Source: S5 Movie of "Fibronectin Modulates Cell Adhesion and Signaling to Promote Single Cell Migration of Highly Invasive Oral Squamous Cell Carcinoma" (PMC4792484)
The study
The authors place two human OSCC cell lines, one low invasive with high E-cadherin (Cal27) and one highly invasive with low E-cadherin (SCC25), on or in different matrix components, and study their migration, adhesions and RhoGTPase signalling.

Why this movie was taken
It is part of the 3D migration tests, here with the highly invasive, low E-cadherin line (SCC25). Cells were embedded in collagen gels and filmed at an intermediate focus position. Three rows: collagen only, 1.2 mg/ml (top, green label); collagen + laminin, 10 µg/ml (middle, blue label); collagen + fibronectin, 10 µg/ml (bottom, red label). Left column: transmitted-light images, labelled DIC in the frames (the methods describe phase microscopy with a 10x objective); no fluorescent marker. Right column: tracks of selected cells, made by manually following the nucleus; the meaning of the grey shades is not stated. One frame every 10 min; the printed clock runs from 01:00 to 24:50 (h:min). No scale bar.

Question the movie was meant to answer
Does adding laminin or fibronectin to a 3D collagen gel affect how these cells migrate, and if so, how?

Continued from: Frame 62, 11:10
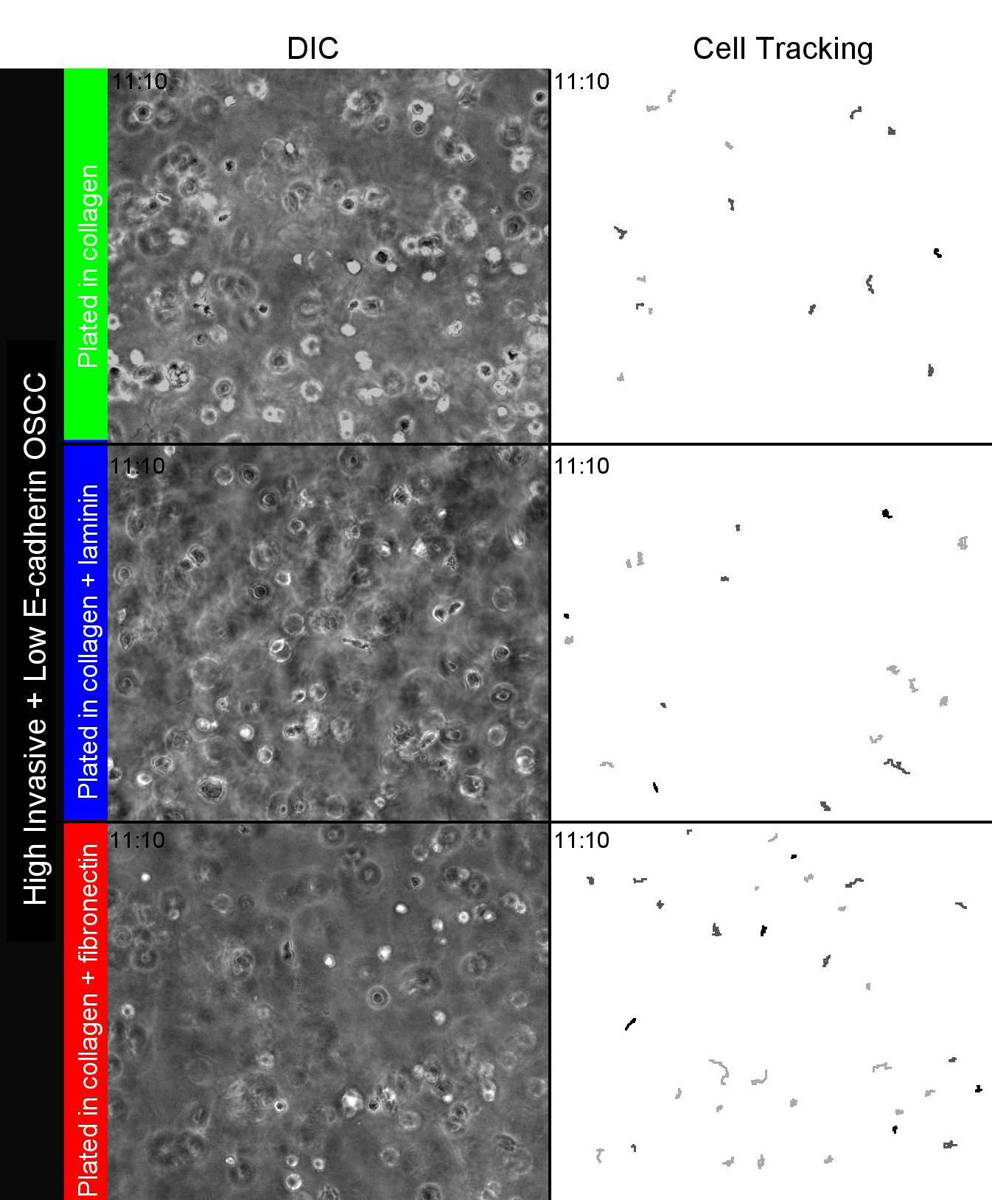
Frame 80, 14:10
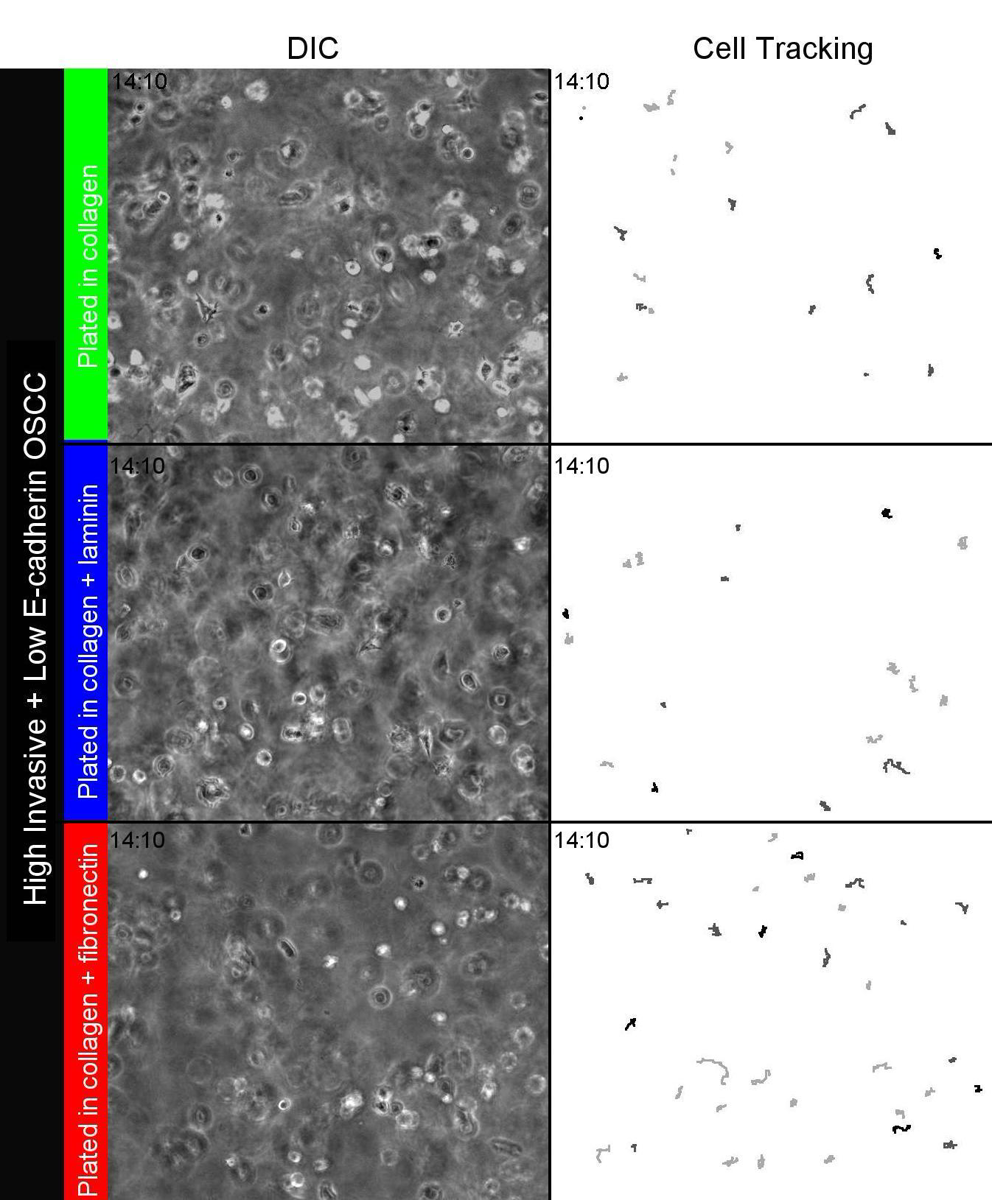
SCC25 cells are dividing in the gels, in at least two of the three matrices during these three hours. In collagen alone, a dark cell on the upper left rounds up and splits at about 12:10, and its daughters put out arms in opposite directions by 13:00; a second, near the top left corner, splits at about 13:50. In fibronectin, a bright cell at the upper right splits at about 12:10. New tracking points start at these places soon after. The cells are therefore healthy enough to cycle, and each division makes a cell round up before it can resume probing.

The two earlier daughters on the left of collagen alone overlap and together form a star by about 13:10, with branched, pointed arms held to 14:10 while their tracks barely lengthen. The arms, probably actin-driven and gripping collagen, belong to two cells pressed together, so they need not be one cell pulling against itself. Other elongated or spindle-shaped cells now lie in all three gels, so polarisation needs no added ligand.

In fibronectin, a nucleus at the lower right and the longest path each advance by most of a cell diameter in different directions, and one near the top by about half. In laminin the lower-right path turns and lengthens by about half a diameter; most others hardly change. Fibronectin still shows the most visible steps, but more cells are tracked there, so an effect is not established.

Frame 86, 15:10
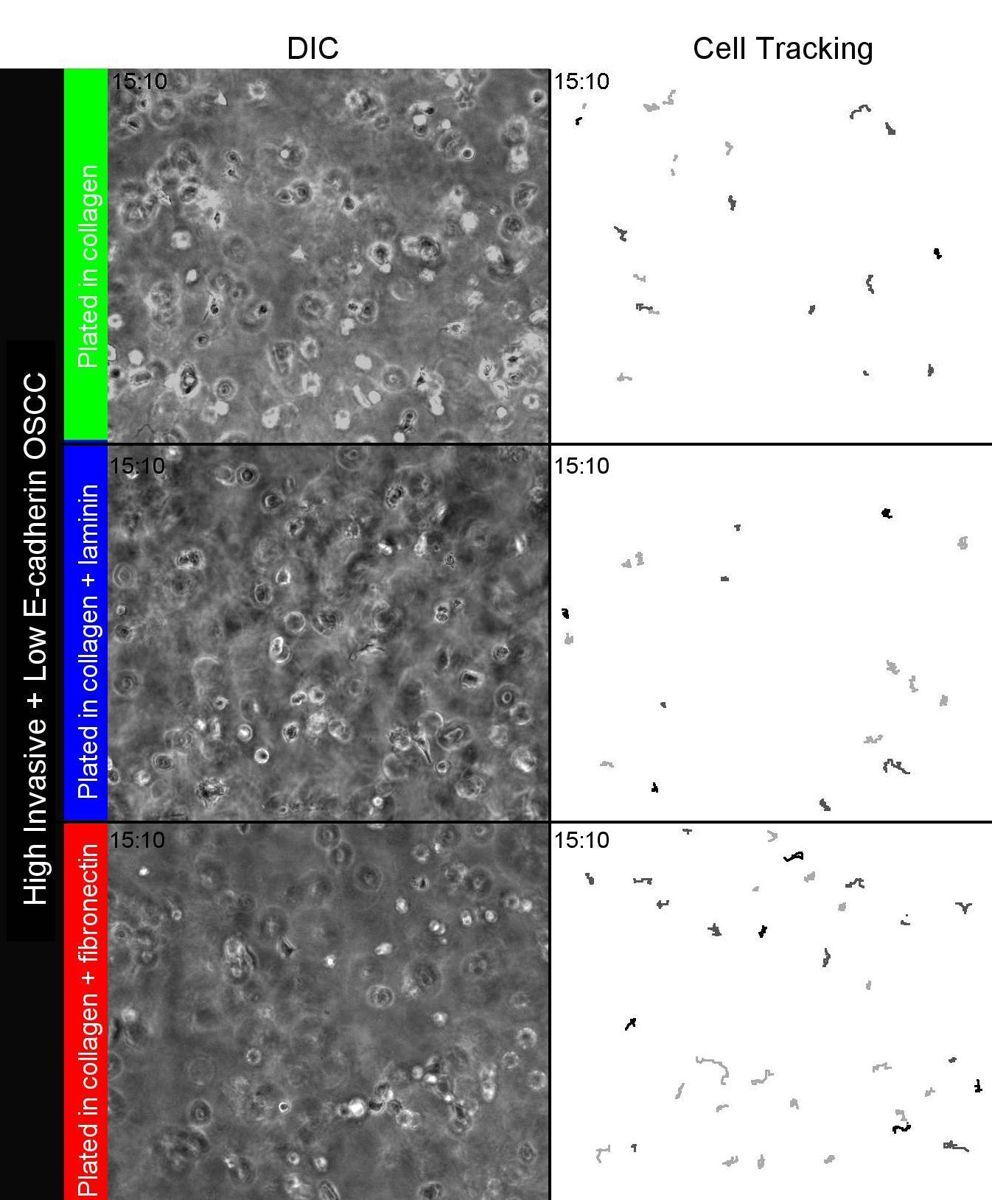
SCC25 arms extend and withdraw within this hour. On the left of collagen alone, the two daughters keep a shared star until about 14:40; by 15:10 one is a thin spindle and the other a round, dark body beside it. One nucleus there shifts by about two thirds of a cell diameter, probably as its arms let go on one side. A second cell, at the lower right of that gel, also becomes spiky around 14:40 to 14:50 and then more compact, so this cycling needs no added ligand.

In fibronectin, the elongated lower-right cell shows how a step can be made. It had lain stretched for hours with its nucleus nearly still; between about 14:30 and 15:10 it collapses toward one end into a compact form, and the nucleus moves that way by most of a diameter. Adhesions at one end probably released while those at the other held, so actomyosin contraction turned length into displacement. The nucleus near the top moves about as far in the opposite direction. Another cell at the upper right becomes two-lobed at about 14:40, a likely division.

In laminin, a tapered cell at the lower right draws out a longer, thin process, yet the tracks hardly change. Extension alone is still not migration, and a matrix effect remains unproven.

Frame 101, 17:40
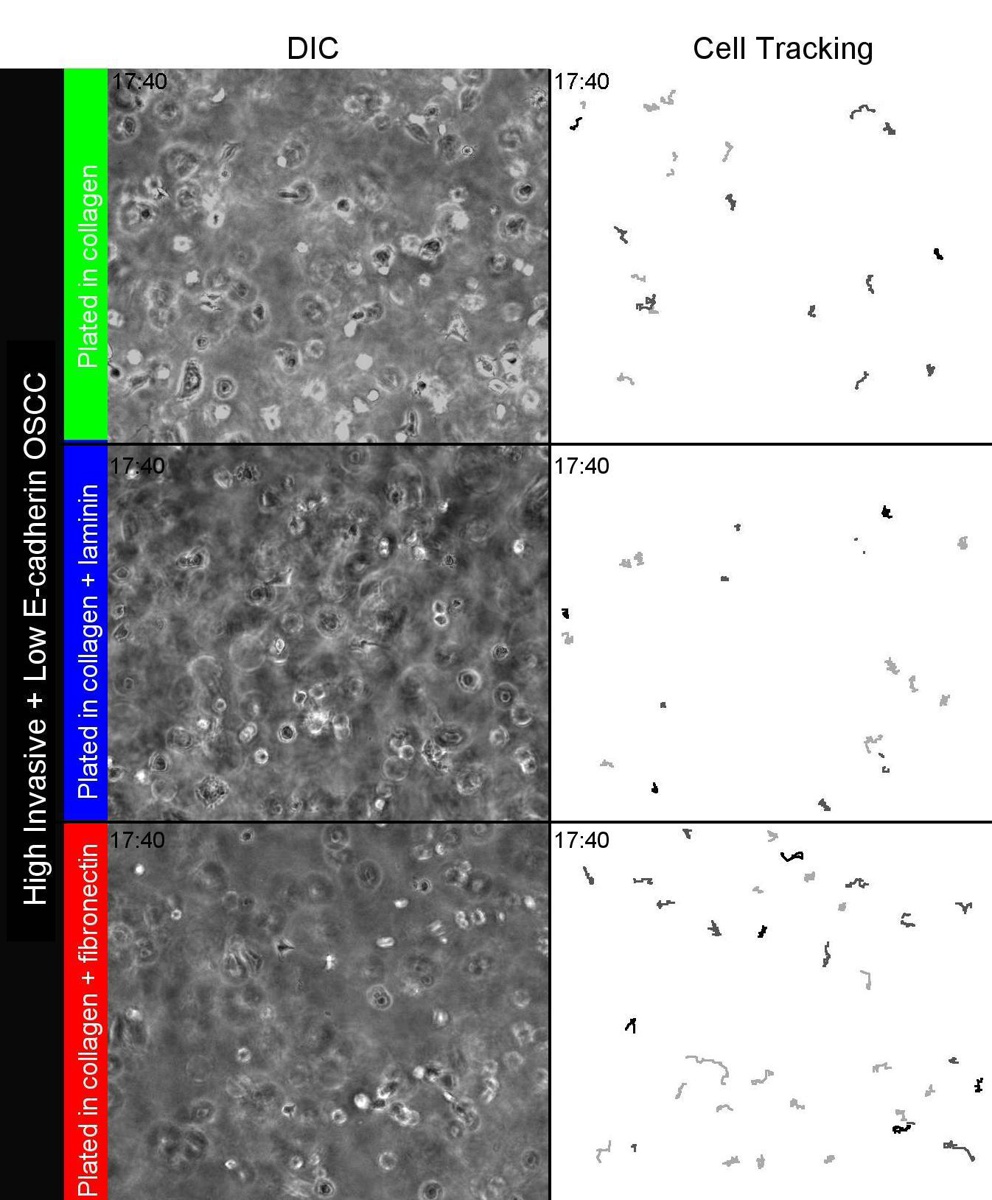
Two SCC25 cells divide in the laminin gel, and several others turn protrusions into short steps. Laminin's longest-moving cell, at the lower right, rounds up by 15:10, is two-lobed at 15:50 and leaves two daughters that spread by 16:20; its track stops there and two new ones begin, so the track ended by mitosis, not by loss from focus. A bright, rounded cell at the upper right splits between about 16:50 and 17:20, and two tracks start on it.

Also in laminin, a tracked cell left of centre becomes angular by about 15:40 and has drawn out several arms by 16:20, which it still holds at 17:40 while its nucleus stays put. The tapered lower-right cell moves by about two thirds of a cell diameter along its process, so extension there did lead to travel.

In collagen alone, the nucleus of the dark, spiky lower-right cell advances by nearly a cell diameter, mostly after 16:20. One daughter on the left also moves by about that much, and by 17:40 the two lie as separate arm-bearing bodies. In fibronectin, the longest path and the lower-right one each lengthen by about half a diameter in opposite directions, so this is not drift; other nuclei step and turn back, which suggests weak persistence. No ligand effect is established.

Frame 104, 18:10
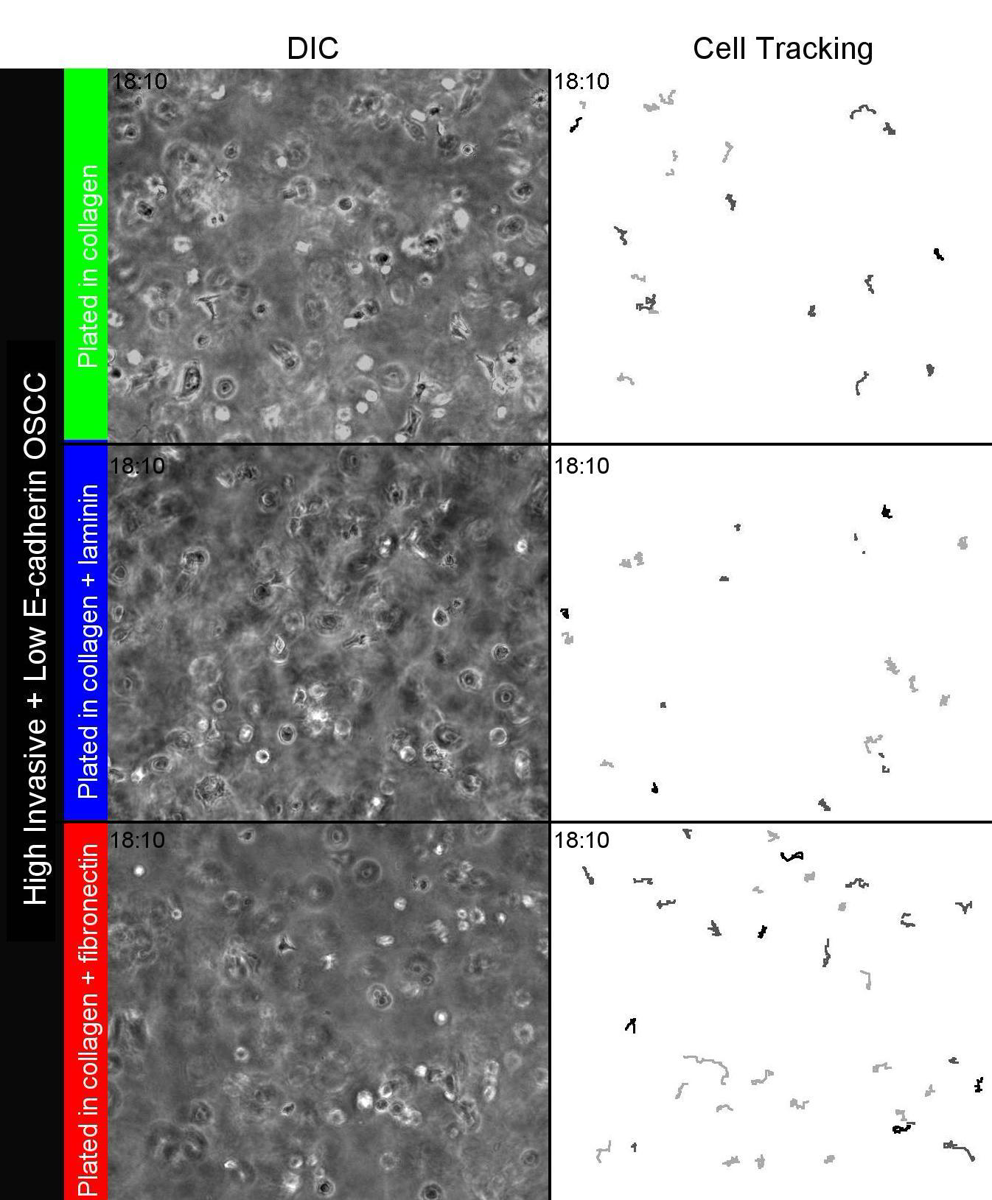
The SCC25 cells keep remodelling their protrusions faster than they move their nuclei. In collagen alone, the two daughters on the left stretch into thin spindles that meet at one end, making a three-pointed star by about 18:00, while the tracks at their position hardly change. They have both re-formed long arms after the earlier retraction, which supports repeated probing, but the star is two cells, so it is not evidence of one cell pulled in opposing directions. The spiky lower-right cell adds another small step the same way as before, a modest sign of persistence without added ligand.

In laminin, the two daughters of the cell that divided around 17:00 at the upper right are spreading. The lower one becomes a narrow, bright spindle by 18:10 and the upper one lengthens too, so they regain polarity within about an hour of separating, while their nuclei move very little. The cell left of centre keeps its arms without moving its nucleus.

In fibronectin, the longest path and one in the lower centre extend by only a small fraction of a cell diameter. Half an hour is too short to rank the matrices at these speeds.

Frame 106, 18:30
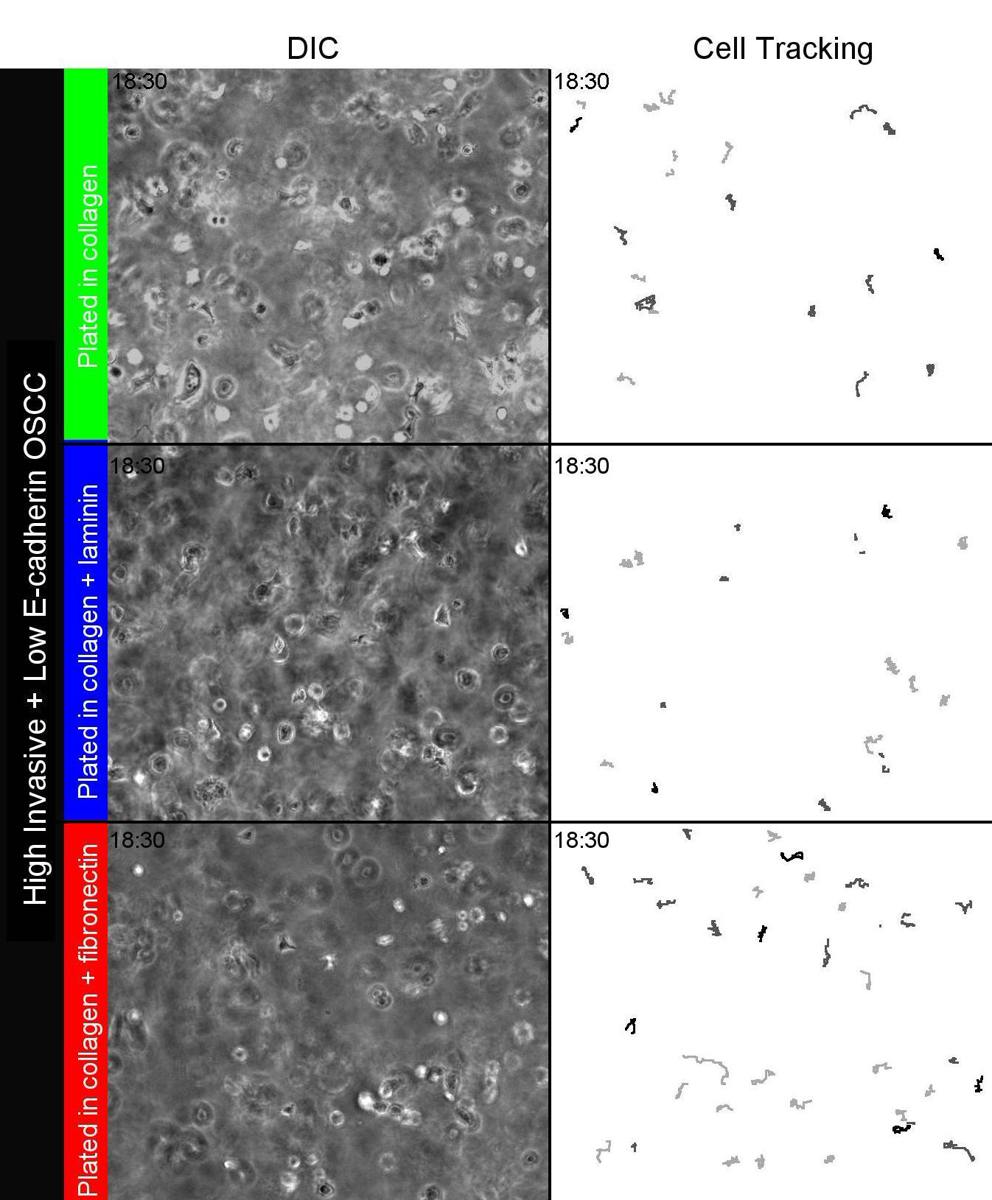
The two daughter SCC25 cells on the left of collagen alone are letting go of each other. Their shared three-pointed star comes apart from about 18:20, and by 18:30 one is a small, ragged body and the other a slimmer spindle pointing away. One track there doubles back across its earlier path, so a nucleus moves by most of a cell diameter with little net gain. Contact or adhesions on one side have probably released, and actomyosin tension has drawn each body toward what still holds. Contraction is present, but lasting front-rear polarity is not. The elongated profile near the bottom right of that gel separates in the same way, into a rounder and a tapered body; it is two touching cells rather than one cell shortening.

In laminin, the upper-right daughters persist as spindles and one track there adds a tiny step. A round cell right of centre becomes angular, probably beginning to spread. In fibronectin, the established paths hardly lengthen, and the new point is an added cell, at the site of the division seen around 14:40. Neither added ligand gives a visible gain over this interval.

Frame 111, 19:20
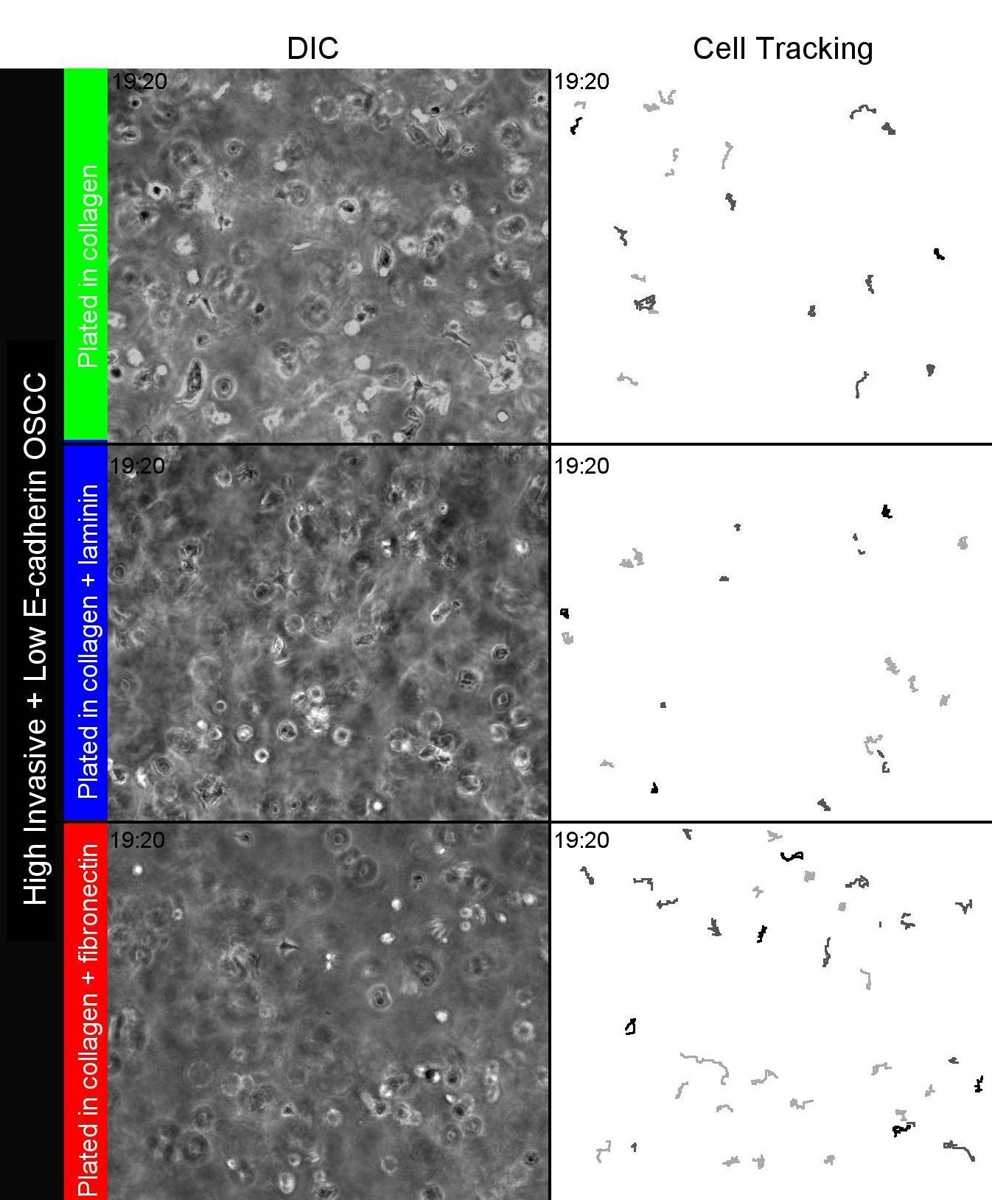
SCC25 cells in all three gels are remodelling their shape while their nuclei stay almost anchored. In collagen alone, a cell at the lower right that has carried several arms since about 16:10 sends one of them out from about 18:50 until, at 19:20, it points directly at an arm reaching back from a neighbouring group, the two tips nearly meeting. Both are probably polymerising actin along the same collagen fibres, perhaps fibres they have pulled taut between them, though these images cannot show fibre tension. The daughters on the left stay as a ragged body and a slender spindle, with little gain at their tracks.

In laminin, the angular cell right of centre is now elongated, which supports the earlier reading that it was spreading. The star-shaped cell left of centre has kept arms since about 16:20 and is now sharply branched, yet its nucleus has hardly moved in these three hours: a stable set of arms, probably balanced in pull. A lower-right track adds a tiny step.

In fibronectin, one nucleus on the left nearly closes a loop, so it moves without net gain, while those that step most do so within their earlier paths. Protrusion occurs in every gel, but persistent traction is still missing, and no matrix pulls ahead.

